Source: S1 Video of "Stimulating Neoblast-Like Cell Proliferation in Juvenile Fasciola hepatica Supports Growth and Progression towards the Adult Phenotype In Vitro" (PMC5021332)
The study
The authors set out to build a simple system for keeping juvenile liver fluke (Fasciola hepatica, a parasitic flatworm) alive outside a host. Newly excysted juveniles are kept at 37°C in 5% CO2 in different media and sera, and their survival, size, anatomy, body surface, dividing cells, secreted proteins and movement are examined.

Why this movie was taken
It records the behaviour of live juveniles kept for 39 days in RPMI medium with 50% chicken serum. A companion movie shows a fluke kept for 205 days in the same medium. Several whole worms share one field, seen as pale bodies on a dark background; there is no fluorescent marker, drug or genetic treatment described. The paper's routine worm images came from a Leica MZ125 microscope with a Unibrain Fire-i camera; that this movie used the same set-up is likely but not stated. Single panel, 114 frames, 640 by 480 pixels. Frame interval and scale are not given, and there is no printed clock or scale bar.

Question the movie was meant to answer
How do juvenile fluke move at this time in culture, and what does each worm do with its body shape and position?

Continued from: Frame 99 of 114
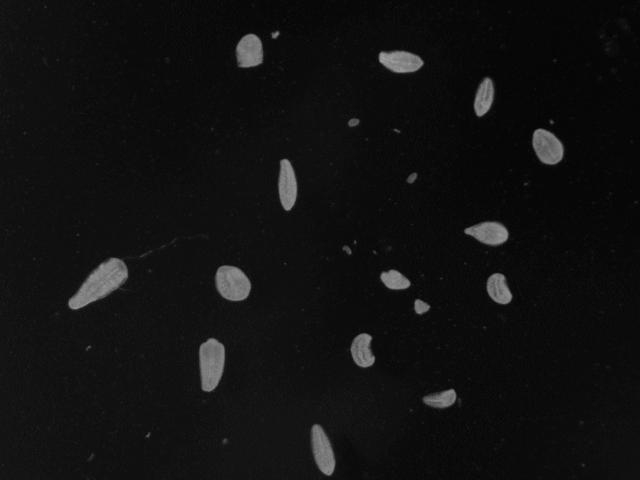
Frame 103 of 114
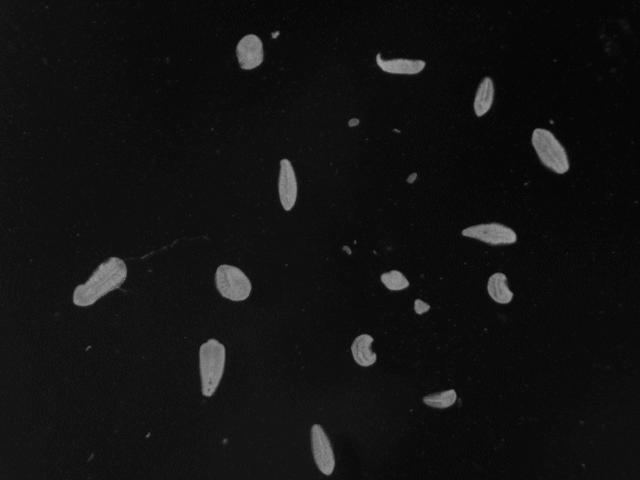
Two juveniles that have just refilled a narrowed half now lengthen toward the other end, so this refill-then-stretch sequence has appeared in both. The outer oval extends steadily into a slimmer spindle. The former arrowhead first absorbs the neck behind its new tip into a smooth taper and pushes out its broad end, then stops lengthening. Circular contraction along much of the body probably squeezes a nearly constant tissue volume lengthwise in each.

The upper waisted worm changes sharply: its blunt neck thins into an upturned hook as the body narrows and one flank flattens. One-sided longitudinal contraction probably bends the tip, but the body narrows with little gain in length, so it has probably also partly rolled onto its edge or folded its margin.

The broad, tapered worm below the thread-bearing one, still since the start, now moves: it stretches one end by about an eighth of its length, and two dark spots, perhaps suckers or gut contents, show there. Its long stillness was therefore rest.

The thread-bearing worm withdraws its free end into a broad knob behind a shallow, one-sided waist. The bowed worm's hollow deepens slightly, and the small oval below the former arrowhead curls too. Several others stay quiet, and none travels appreciably.

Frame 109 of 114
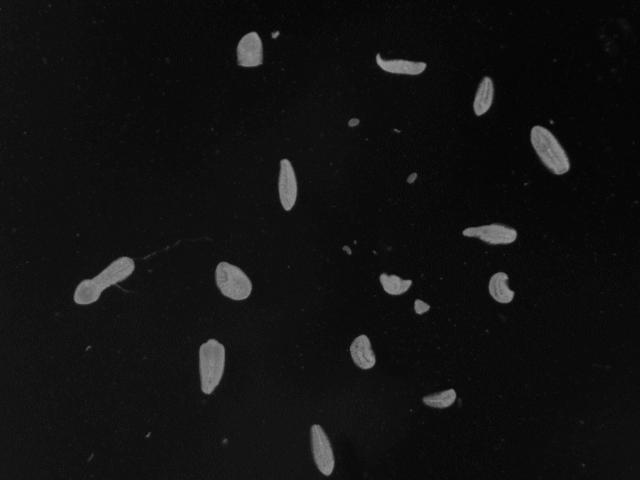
The thread-bearing juvenile turns its shallow waist into a firm ring of circular contraction, then squeezes the rest of its body longer. The waist deepens on both sides and sets off a round knob. Beyond it, the thick arm slims steadily and its thread-side end advances while the knob stays nearly in place, so tissue is probably forced mostly into the arm. This repeats the worm's earlier sequence, in which the body also lengthened while the knob formed. The thread keeps only a slight drift as the end advances, so the worm is not clearly pushing it.

The lower bowed worm relaxes its hollow into a shallow bean shape, confirming a reversible bend, while the small oval below the former arrowhead does the opposite and curls into a C. The notched worm reopens its indentation between two raised corners. The former arrowhead pinches a neck behind its tip with little change in length, so this is local squeezing without added reach. The uppermost oval tapers one end and flattens the other, becoming bullet-shaped, while the outer oval lengthens slightly further. Most others stay quiet, and none travels appreciably.

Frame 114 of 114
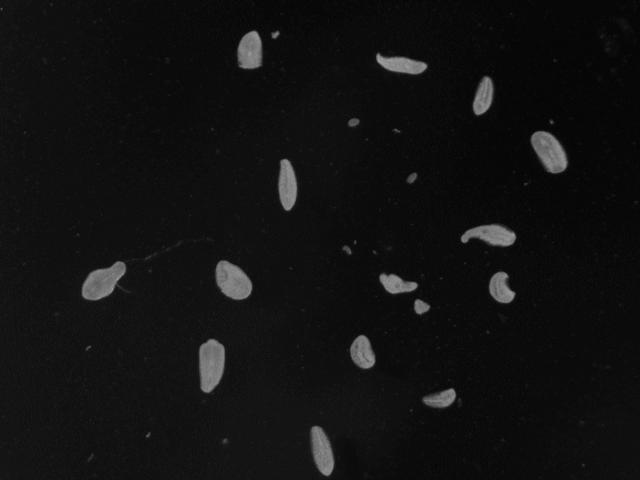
The thread-bearing juvenile runs its second travelling squeeze to the far end. The waist moves away from the knob, which broadens steadily along the arm and leaves a short, narrow neck, while both ends move inward. A band of circular contraction is probably passing down the arm as longitudinal muscle shortens the worm and returns arm tissue to the bulb. The direction is the same as in its earlier squeeze. The thread's far part keeps its slight drift as the arm retreats, so firm attachment is unlikely.

The former arrowhead arches its narrow neck into a drooping hook, fitting one-sided longitudinal contraction. The outer oval holds its length, then shortens late and broadens, and the notched worm pushes one corner into a pointed arm. The small oval below the former arrowhead holds its C-shaped curl.

Several others are quiet now, but every one of the fourteen worms has changed shape at some point, so all are alive and their stillness is intermittent rest. To the end, the juveniles at day 39 still lengthen, squeeze, bend and withdraw on individual schedules, yet barely travel, so neuromuscular control works while crawling is not shown.

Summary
Juvenile flukes have no rigid skeleton, so their muscles change shape by acting on a fluid-rich parenchyma. Known flatworm anatomy suggests that circular muscle narrows and lengthens the body, longitudinal muscle shortens it, and one-sided longitudinal pull bends it. Muscle activity is inferred here. Times are frame numbers, as the interval is unknown.

At frame 1 the worms already differ in posture. By frames 7–16 several extend and retract one end repeatedly. The outer oval sends a squeeze along its body and absorbs the narrowed half (22–33), then stretches the other way (35–40). The thread-bearing worm spreads a waist along its body and withdraws its arm (37–48). The comma-shaped worm extends and steers a tip (53–58), then runs a squeeze from that tip to its far end (58–72). Bending is prominent at 78–85. Two neighbours form bulb-and-shaft shapes by 91, and both refill and re-stretch by 103. The thread-bearing worm runs a second squeeze (103–114). Activity continues to the end, unsynchronised, with little travel.

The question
The movie answers most of the question. Juveniles at day 39 lengthen and retract (7–16, 35–40), send travelling squeezes along the body (37–48, 58–72, 86–97), and bend or hook (85, 114). The notched worm repeatedly extends and absorbs an arm (46–61), while an early C-shaped worm uncurls, contracts into an oval and later bends again (1–40). No worm's centre ends more than about a quarter of a body length from its start, so this is mainly probing in place. All fourteen worms change shape at some point, by at least 15% in length, so all are alive; some rest for long stretches. The movie cannot give speeds or show sucker use, and without a comparison it cannot show whether the medium affects movement.

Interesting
First, three worms each run two full squeezes, and in each worm both go the same way: the outer oval (22–33, 86–97), the arrowhead worm (58–72, 86–97) and the thread-bearing worm (37–48, 103–114). In the last two the squeeze starts nearer the probing end. This matches the front-to-rear circular waves called normal motility in juvenile liver fluke (PMC4730779). I am confident of the fixed direction, less so of which end is the front, and unsure what the waves achieve here; they might drive the worm through tissue. Identifying the suckers, blocking serotonin or neuropeptides, and offering a soft gel to penetrate would test this.

Second, shafts form with little lengthening while the outline shrinks by a fifth or more (27, 91), so tissue probably thickens out of view, or thin margins fold. I am moderately sure the outline alone misleads. Side-view or three-dimensional imaging would separate these and guard against treating posture as growth.

Third, activity is uneven. The outer oval and the thread-bearing worm rarely stop, whereas one broad worm stays still until frame 98 and then stretches by an eighth. A short recording could therefore count a resting worm as dead. Longer recordings and gentle touch would show how long such rests last and whether they track size.

